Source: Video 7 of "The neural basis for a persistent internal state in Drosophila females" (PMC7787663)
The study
The authors use optogenetics to activate subsets of Doublesex+ pC1 neurons in the female brain, score behaviour toward males, map synaptic partners by electron microscopy, and image brain activity.

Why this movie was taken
It is an example from the pan-neuronal imaging experiments. A blind (norpA) female expresses the calcium indicator GCaMP6s in all neurons and the red-light-gated channel CsChrimson in the pC1-A line (one pC1d and one pC1e neuron per hemisphere). Single panel: two-photon maximum z-projection through 60 µm; these experiments scanned the dorsal part of one brain hemisphere. Colour codes the calcium response, (F(t)-Fo)/Fo, i.e. change from baseline: dark blue is low, yellow is high. The recording covers 5 min before, 5 min during and 9.5 min after activation (700 nm light, 100 Hz), sped up 20 times. The stated volume rate is 0.1 Hz. No clock, stimulus marker or scale bar is visible in the two frames seen; which hemisphere is shown is not stated.

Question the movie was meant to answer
Does calcium signal in the imaged brain region change over the recording, where, and with what time course relative to the activation light?

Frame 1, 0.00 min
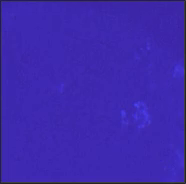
In this blind female's dorsal brain hemisphere, the neurons are near their resting calcium levels, with only a few local fluctuations. Every neuron carries GCaMP6s, which brightens when calcium enters during activity. Only two pC1-A neurons per hemisphere, one pC1d and one pC1e, carry CsChrimson, a channel that depolarizes them in red light. pC1 neurons express Doublesex, and other work links them to sexual receptivity and aggression (PMC7787668). The experiment asks how far activity spreads from so few cells, and whether it ends with the light or outlasts it. The norpA mutation blocks phototransduction in the eyes, so a response is less likely to be simple vision.

By the stated protocol this is the pre-stimulus period. Most of the hemisphere sits at the low end of the scale, meaning little change from baseline, not silence or absent neurons. Weak rises mark a granular, curved cluster with a smaller patch beside it, plus scattered spots elsewhere. The cluster's texture suggests synaptic neuropil or grouped cell bodies, but I cannot assign it to a named region. These rises probably reflect spontaneous activity, though noise or slight brain movement could contribute. The image refreshes about every 5 s on this clock rather than the stated 10 s, so it can follow slow, sustained changes but not individual spikes.

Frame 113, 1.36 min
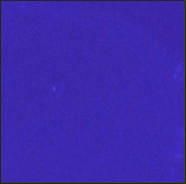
Before the light comes on, a small set of neurons is firing in spontaneous bouts while most of the hemisphere stays near baseline. GCaMP6s signal in the granular cluster and its neighbouring patch ends within about 15 s, returns from 0.73 to 1.20 min, and is gone again by 1.36 min. In both bouts the patch continues into a thin, curved process, which stands out best in the second. The three rise and fall together, so they probably belong to one neuron, or a few coupled ones, with the process as a neurite and the grains as synaptic swellings on its branches. That makes my earlier alternatives, grouped cell bodies or noise, less likely.

A separate small spot further inside the hemisphere is strongest at 0.65 min, when the cluster is quiet, so these sites do not share one rhythm, and a single brain movement would not easily explain both. Nothing has spread or built up, so these brief, local bouts set the background against which a pC1-A response must be judged.

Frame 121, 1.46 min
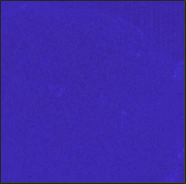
The hemisphere is still at rest, with weak, scattered activity and no shared rise that would suggest pC1-A has been driven. The small spot that was strongest at 1.36 min has faded, while a few grains beside it are slightly higher. This is probably calcium clearing from one neurite or synaptic swelling while its neighbours fluctuate on their own, although the change is barely above noise. A faint short streak remains where the patch fired with the granular cluster, while the cluster itself is quiet.

Only about 6 s has passed, one or two volumes, so the order of these changes cannot be read as a signal passing between neurons, and video compression may alter such faint spots. The earlier bouts have not recruited the wider network, which fits the unstimulated period expected from the protocol.

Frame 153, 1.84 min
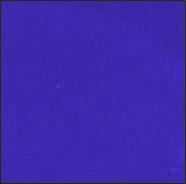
Local groups of neurites are still firing briefly and independently, and the network as a whole stays at rest. A small group of grains inside the hemisphere keeps a weak GCaMP6s rise from 1.46 to 1.59 min, dims, and by 1.84 min is reduced to one stronger point. Elsewhere, a compact spot appears at 1.78 min and is gone by 1.84 min. GCaMP6s signal typically decays within seconds after a short burst, so a bout can fill one volume of about 5 s and be much weaker or absent in the next. These points are therefore probably single swellings or small cell bodies, though isolated noise peaks kept by the maximum projection would look similar.

Weak patches at the edge of the imaged field last longer, which could mean steadier activity or slight movement of the tissue. No rise spreads or holds across regions, as expected before the light, so a sustained, widespread increase would stand out from this background.

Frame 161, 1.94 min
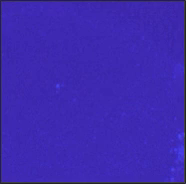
A patch of tissue at the lateral or medial limit of the imaged field has become more active, while the rest of the hemisphere stays near rest. Within about one volume, the weak GCaMP6s rise there grows into a diffuse area with several brighter grains around it. Grains rising together suggest branches of one arbor, or several neurites sharing an input, in a spontaneous bout; the grains could be synaptic swellings or small cell bodies.

Tissue movement could also raise ΔF/F at this edge. The point inside the hemisphere stays in place, which argues against a large sideways shift but not a change in depth. That point also persists while the edge changes, so it is more likely a real active neurite or cell than the isolated noise peak I allowed for at 1.84 min.

The rise is still weak and local, and by protocol the light is not yet on, so I would not attribute it to pC1-A.

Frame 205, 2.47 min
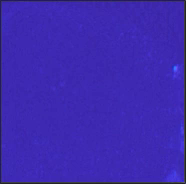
Two sites at the same margin of the imaged hemisphere are active on different schedules, while the rest of the brain stays near rest. The larger patch strengthens to about 2.12 min, dims, partly returns at 2.29 min, then shrinks to a thin strip, with a separate weak patch further along the margin. Meanwhile a compact site builds from a faint haze at 1.94 min to the strongest local signal by 2.47 min. A rise over several volumes probably means repeated or sustained firing in one cell or neurite cluster rather than one short burst.

The opposite trends argue against one shared input driving both sites. Tissue movement remains possible at this margin: a faint curved border, probably the brain's outline, appears from 2.03 to 2.21 min while the large patch fluctuates.

The interior point faded by 2.03 min, so it was less persistent than I suggested, but weak grains recur nearby, which favours a real source. By protocol the light is still off, so this is still baseline activity.

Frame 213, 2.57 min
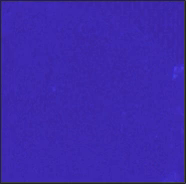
The marginal bouts have subsided and the hemisphere is quieter still, well before the protocol turns the light on. Between 2.47 and 2.53 min the compact site loses its strong GCaMP6s peak and leaves a few weak grains, while the strip along the margin nearly disappears and the patch further along fades. Little changes from then to 2.57 min, so this is probably a single step between volumes. GCaMP6s can clear that fast once firing stops, and the remaining grains may be swellings or small neurites still holding some calcium.

Because the three sites drop together, I would soften my argument at 2.47 min that they are independent: a shared fall in drive or a small change in tissue depth could lower all of them. One interior grain stays in place as its neighbour fades, which argues against a sideways shift but not a depth change. The build-up at the compact site recruited no visible wider activity.

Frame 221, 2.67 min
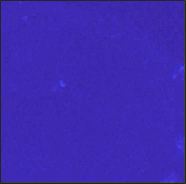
The resting hemisphere has begun another round of weak, local activity, with nothing yet resembling a network-wide response. Inside the hemisphere, a small cluster of grains gains GCaMP6s signal right beside the grain that was already visible, which stays in place and remains weak. Two tissue points a short distance apart changing by different amounts suggests swellings on neighbouring neurites, or branches of one arbor, firing unequally rather than a sideways shift. This is also where weak grains recurred earlier, which supports a real, intermittently active source.

A patch further along the margin also strengthens, and a small separate spot appears far across the field. The compact marginal site keeps its two main grains with little net change, and the remaining marginal patch is steady. A depth change might be expected to alter these too, so it is a less complete explanation, though uneven tissue movement remains possible. The new rises fall within about one volume, so their order cannot be resolved. By protocol the light is still off, making this spontaneous baseline variation.

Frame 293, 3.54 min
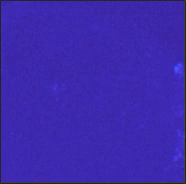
One compact group of neurites at the hemisphere's margin has entered a longer spontaneous bout, while the wider network stays at rest. GCaMP6s there is weak through 2.96 min, rises clearly by 3.10, is strongest around 3.25 and remains raised at 3.54. That spans several volumes, so repeated firing is more likely than one burst followed by calcium decay.

The patch further along the margin behaves differently: it shrinks to a point at 2.81 min, widens into an elongated cluster by 2.96, then breaks into grains that brighten and fade unequally. These could be branches or neighbouring neurites taking turns, but the curved border, probably the brain's outline, reappears from 2.81 to 3.10 min, so movement may contribute to that widening. The compact site outlasts the border, which favours real activity there. The interior cluster weakens without disappearing, supporting an intermittently active source. By protocol the light is still off, and nothing has spread inward.

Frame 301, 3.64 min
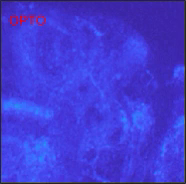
The imaged brain has switched from isolated bouts to a broad rise in calcium as optogenetic activation of pC1-A begins. The OPTO marker appears after about 3.6 min of baseline on this clock. GCaMP6s signal now reveals much of the hemisphere: a long band, rounded neuropil-like areas and thin processes, with darker pockets between them. The granular cluster and patch that fired bouts earlier are lit too. So few CsChrimson-bearing cells could not fill all this tissue themselves, so the likely explanation is synaptic recruitment of many neurons; pC1d and pC1e are cholinergic by RNA profiling (PMC7787668). The response is still modest on the scale, and its spread is too fast to order here.

A fainter rise about one volume before the marker already has the same spatial pattern, unlike any earlier bout. The light probably came on during that volume, with the marker slightly late. The region beyond the brain's edge stays dark, which argues against uniform light leak. The compact marginal site changes shape, so movement may contribute, and only unstimulated-genotype controls could exclude a direct light effect.

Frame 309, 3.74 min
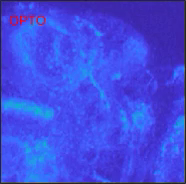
The pC1-A-triggered response is growing, and unevenly, which suggests that the recruited neurons are being driven to different degrees. GCaMP6s climbs most in the long band and in the junction deeper in the hemisphere, which continues into a thin process now traceable further along its length. The curved areas around a darker core gain almost as much, as does the clustered neuropil-like tissue near the band, while the rounded area nearer the opposite side gains only about half as much. The granular cluster and patch that fired on their own before the light now carry about twice the contrast of those bouts, so pC1-A drive may reach a circuit that is also spontaneously active.

Continued rise under steady light probably reflects repeated firing, with calcium accumulating and synaptic drive spreading or reverberating. The band and junction could hold dense pC1-A targets, but this pan-neuronal signal cannot separate direct partners from later relays.

The main structures keep their positions and the area beyond the brain's edge stays dark, so sideways movement or uniform light leak explains this poorly. With about one volume elapsed, the order of recruitment remains unresolved.

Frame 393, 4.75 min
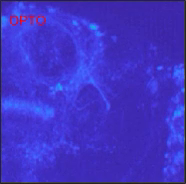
The network's broad response to pC1-A activation has proved brief, leaving a smaller set of structures active while the OPTO marker stays on. Across the field, signal halves within about 15 s of its high at 3.74 min and is level from about 4.2 min: the rounded, neuropil-like areas on the far side of the hemisphere nearly vanish and the long band dims but persists. Recruited inhibition, synaptic depression or CsChrimson desensitization could each cut the response under constant light. An initial arousal or movement signal could also add to the surge, since running engages most neurons in other flies (PMC10495430).

The tissue ringing the dark core and the junction hold a weak, nearly steady GCaMP6s signal, which probably reflects continuing drive. A cluster of grains below the ring is strong by 4.07 min and then fluctuates; it occupies the interior site that fired weakly before the light, so an already active unit has probably been driven harder.

At the far edge, rounded, cell-body-like grains gain signal after 4.24 min, in the same margin as the compact site. They could be late responders, but because the texture there changes and neighbouring structures vanish, a depth shift could contribute, even though the junction and band stay in place.

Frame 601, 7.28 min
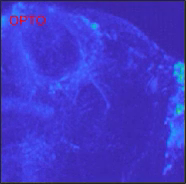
While pC1-A activation continues, activity is shifting within the hemisphere: one early responder is losing drive while another group of cells slowly gains calcium. The long band fades gradually from 4.75 to 7.28 min, whereas the tissue around the dark core keeps its GCaMP6s signal and the junction's thin process persists more faintly. This suggests that depression or inhibition weakens some recruited pathways more than others. Around 6.2 to 6.3 min the granular cluster, its patch and curved neurite fire together for about 10 s in the form of their pre-light bouts, so this unit still has its own activity under the light.

At the far edge, the cell-body-like clusters rise over about two minutes, are high by 6.85 min and stay high. Such a slow rise could reflect late recruitment or calcium building up in somata. The brain's outline is faint at 5.18 and 6.44 min and clear at 7.28, showing that the tissue moves, but the clusters also strengthen when it is nearly invisible. That weakens my depth-shift explanation for their rise, although slow drift remains possible; the new signal just inside the outline is more probably movement.

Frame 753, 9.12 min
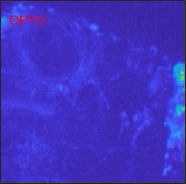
The response to pC1-A activation holds almost steady until about 9.0 min, then loses about a third of its height in one volume, with OPTO still displayed at 9.12. The tissue around the dark core, the long band and the junction fall together and in place. The outline was also weak or absent at 7.89 and 8.20 min without such a loss, so movement alone is a less complete explanation. The marker appeared about one volume after the first rise, so it may also go off late, and this may already be the loss of light; waning drive is the alternative.

The far-edge clusters hold the strongest GCaMP6s signal, reaching a high around 8.20 to 8.82 min before easing slightly. The upper one is the compact site that was active before the light, and it strengthens when the outline is clear at 8.5 min, so movement contributes to its level.

The brain appears to alternate between two positions. Against this, the granular cluster, its patch and neurite fire again at 7.8 to 7.9 min and from 9.02 min. They keep the form of the pre-light bouts and appear without a matching change in outline, so these are probably the same unit's own bouts.

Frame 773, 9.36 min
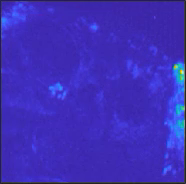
The light has just gone off, and the recruited network is splitting: the tissue that depended most on pC1-A drive loses calcium over several volumes, while other sites stay active or gain. With the OPTO marker gone by 9.20 min, GCaMP6s signal around the dark core, along the long band and in the junction continues the fall seen at 9.12, and by 9.36 is at less than half its level under light. Its early steps leave the structures in place, so they probably reflect lost synaptic drive as calcium clears. By 9.28 min the small cells toward the far edge have changed, so a depth shift probably adds to the later part. The bout in the granular cluster and its neurite, under way as the light ended, is over by then.

The far-edge clusters do not follow: their strongest points rise by 9.28 min, showing activity or retained calcium outlasting the light, though only by about 10 to 15 s so far. The grains below the ring also strengthen, well above their recent level under light. This could be rebound from inhibition recruited by pC1-A, or another spontaneous bout, since this site fired before the light and fluctuated under it.

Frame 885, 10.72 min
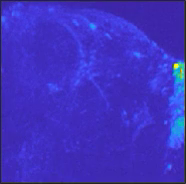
Part of the recruited network is still active about a minute and a half after the light went off, while other parts have stayed off. The tissue on the junction side of the dark core, the junction and its thin process return from 9.59 min; by 9.75 the tract has about three-quarters of its contrast under light, and it holds through 10.72. It stays whether the brain's outline is clear (9.81) or nearly absent (10.04), so movement alone does not explain it; the dip before it was probably partly a depth shift. The long band and the opposite side of the ring do not recover, so the loss there was real and those pathways probably needed ongoing pC1-A drive.

GCaMP6s clears within seconds, so the persistence suggests continued firing, perhaps from recurrent excitation, such as the reciprocal connections between pC1d and aIPg neurons (PMC7787668), or slow neuromodulation, though a drifted baseline could also hold ΔF/F up. The far-edge clusters diverge: the upper one stays high, while the lower peaks near 10.04 to 10.27 min and then drops. The grains below the ring fade gradually, more like a bout ending than a lasting rebound. At 10.72 min the granular cluster and patch light up again in their pre-light form, so this unit is starting another bout.

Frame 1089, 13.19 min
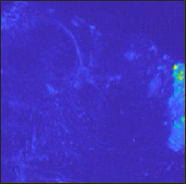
Four minutes after the light went off, the activity that outlasted pC1-A drive is running down. The tract around the dark core is still traceable, but its contrast has fallen to roughly half by 13.19 min, and the junction's thin process is weaker still. The loss shows at 11.96 and 13.19 min, when the outline is about as faint as at 10.04, so movement alone does not explain it. The decline over minutes is far slower than GCaMP6s clearance, so firing is probably waning as recurrent or neuromodulatory drive fades, although baseline drift could contribute.

The bout in the granular cluster, with its patch and curved neurite, lasts to about 11.0 min and then stops. The grains below the ring have faded to weak points, so their burst after light-off has mostly ended.

The far-edge clusters still hold the strongest signal. The upper one dips at 11.96 min, recovers by 12.37 and is lower at 13.19 as the brain's outline fades, returns and fades, so those swings are probably movement rather than firing. The lower one fluctuates without a steady decline. A hollow ring at 11.96 min is probably a cell body with GCaMP6s-poor nucleus coming into view.

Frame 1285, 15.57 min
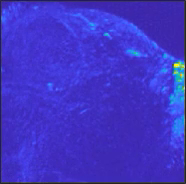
More than six minutes after light-off, the recruited network is losing its persistent activity, while the far-edge clusters still carry the strongest GCaMP6s signal. The tract around the dark core is clear at 13.59 min, weaker at 13.98 and then only a trace. At 15.57 the brain's outline and nearby cells return, yet only part of the tract reappears. Its weakness in a similar tissue position suggests that firing is waning, as slow recurrent or neuromodulatory drive runs down, though the depth may not match exactly. The junction and its process are no longer distinct.

The granular cluster, its patch and curved neurite fire two more bouts, at about 13.3 to 13.6 and 14.9 to 15.0 min. They have the form seen before the light, and the outline is stronger in the first than the second, so this is a recurring unit that continues after the network response fades.

The spindle-shaped site and small stalked cells near the outline brighten at 13.59 and 15.57 min and dim between, so tissue movement probably drives much of that. The upper far-edge cluster follows the same pattern, whereas the lower one stays raised throughout; low baseline fluorescence there could also inflate ΔF/F. The grains below the ring persist weakly.

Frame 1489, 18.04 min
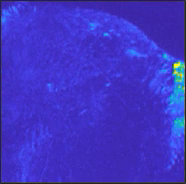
Almost nine minutes after light-off, the tract, band and junction that pC1-A recruited have lost nearly all their distinct signal, so the response outlasted the drive by minutes but is not permanent. Part of the tract near the outline shows again at 16.81 min as that tissue comes into view, but it is barely traceable at 18.04, although the brain's outline and the small stalked cells are still visible. Some of that loss may be movement, but the overall trend fits recurrent or neuromodulatory drive running down. The hemisphere has not returned fully to its starting state: a diffuse ΔF/F rise across it is now about three times the pre-light level. A slow drift of the tissue away from its baseline position is the likelier cause, though weak, widespread activity cannot be excluded.

The spindle-shaped site and stalked cells still dim and brighten with the outline, so they report mainly tissue position. The upper far-edge cluster now stays high even when the outline nearly vanishes at 16.40 min, so I tied it too closely to movement at 15.57. The lower one peaks at that moment and drops as the outline returns, making depth a likely contributor there. Sustained firing or an inflated ΔF/F from low baseline fluorescence could explain the clusters' persistence.

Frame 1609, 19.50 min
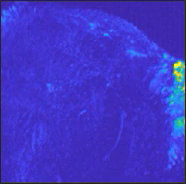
Ten minutes after light-off, little of the recruited pattern remains, and the unit that fired before the light is firing again. The granular cluster, its patch and their long, curved neurite light up together at about 19.3 min, and by 19.50 the neurite is the clearest part, as calcium lingers or firing continues there. Its form and place match the bouts of the first minute, so it belongs to that unit rather than to the junction's process.

The brain's outline, stalked cells and spindle-shaped site hold fairly steady, so tissue depth is probably stable, yet the tract around the dark core stays barely traceable. That favours a real loss of firing over the movement I allowed for at 18.04 min. The grains below the ring spread to a neighbour by 19.01 min and then contract, a weak local bout.

The resting state is not fully restored, because a diffuse ΔF/F rise remains across the hemisphere and the far-edge clusters are the strongest sites. The upper one is at its highest yet, ten minutes after the drive stopped. Such a climb fits drift into tissue with low baseline fluorescence better than a response to the light, although sustained firing remains possible.

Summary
Two CsChrimson-bearing pC1-A neurons per hemisphere appear able to recruit a far larger network, probably through synapses, and GCaMP6s in all neurons reports the resulting calcium. Until about 3.5 min the hemisphere showed only weak, local bouts. Signal then rose, faintly one volume before OPTO appeared at 3.64 min, across a long band, rounded neuropil-like areas, tissue around a dark core, and a junction with its thin process, and peaked near 3.75 min. About half was lost within 15 s under continuing light, perhaps through inhibition, synaptic depression or CsChrimson desensitization, and the rest held nearly level until 9.0 min. As the light ended, OPTO being gone by 9.20 min, all these structures fell over about four volumes. The band and one side of the ring stayed low, but the tract on the junction side returned by 9.75 to about three-quarters of its contrast under light. It began to fade after about 11.5 min, was roughly halved by 13.1 and was nearly gone by 17. Cell-body-like clusters at the tissue margin rose over minutes and stayed strongly raised to the end.

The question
The movie answers it partly. Calcium clearly changes: 2.47 and 3.74 min show a quiet hemisphere becoming broadly active at light onset. Both the rise and the fall begin about one volume before the marker changes, so the marker is probably late by about that much. The time course is a brief surge, a plateau through the light, a fast loss in some structures, and persistence for several minutes in one tract. Volumes refresh about every 5 s here, not 10, so recruitment order is unresolved. OPTO lasts about 5.6 min on this clock against the stated 5, so times may be about 10% long and the opening baseline is shorter than stated. The exact decay is uncertain because the tissue moves, and a diffuse ΔF/F rise, probably drift, reaches about three times the pre-light level by the end. No light control is shown, this is one animal, and regions and cell types cannot be named.

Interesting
1. A granular cluster, patch and curved neurite fire brief bouts together throughout: twice in the first 1.2 min, near 6.2, 7.9 and 9.1 min around the light period, then near 10.8, 13.4, 15.0 and 19.4 min. They also join the surge at 3.74 min, at about twice the bout strength. pC1-A may briefly drive a unit with its own rhythm without resetting it for long. Confidence is high that the bouts recur in the same unit, low for direct pC1-A input. Sparse GCaMP labelling, with repeated stimulation, would test it.

2. The marginal clusters rise slowly and outlast everything else. The upper one was active before the light, climbs through it and goes on climbing for ten minutes after, and its swings partly follow the brain's outline. A strip at the field edge in the companion Dsx+ recording also climbs past light-off. That favours ΔF/F inflated by drift into dim tissue. A cluster midway along the margin rises with the light and declines after it, which fits a response better. Confidence in a neural cause is low for the upper cluster, moderate for that one. A motion-corrected second fluorophore and flies without CsChrimson would separate these.

3. Light-off splits the network: the band needs continuing drive, while the junction-side tract dips and then continues for minutes. Recurrent excitation is a candidate, since pC1d and aIPg neurons are reciprocally connected (PMC7787668). Confidence is moderate for the difference, because tissue movement accompanies the dip, and low for the mechanism. Imaging pC1d and aIPg while silencing one after light-off would test it. The initial surge might also include an arousal or movement signal, as running engages most neurons in other flies (PMC10495430); recording behaviour would show this.

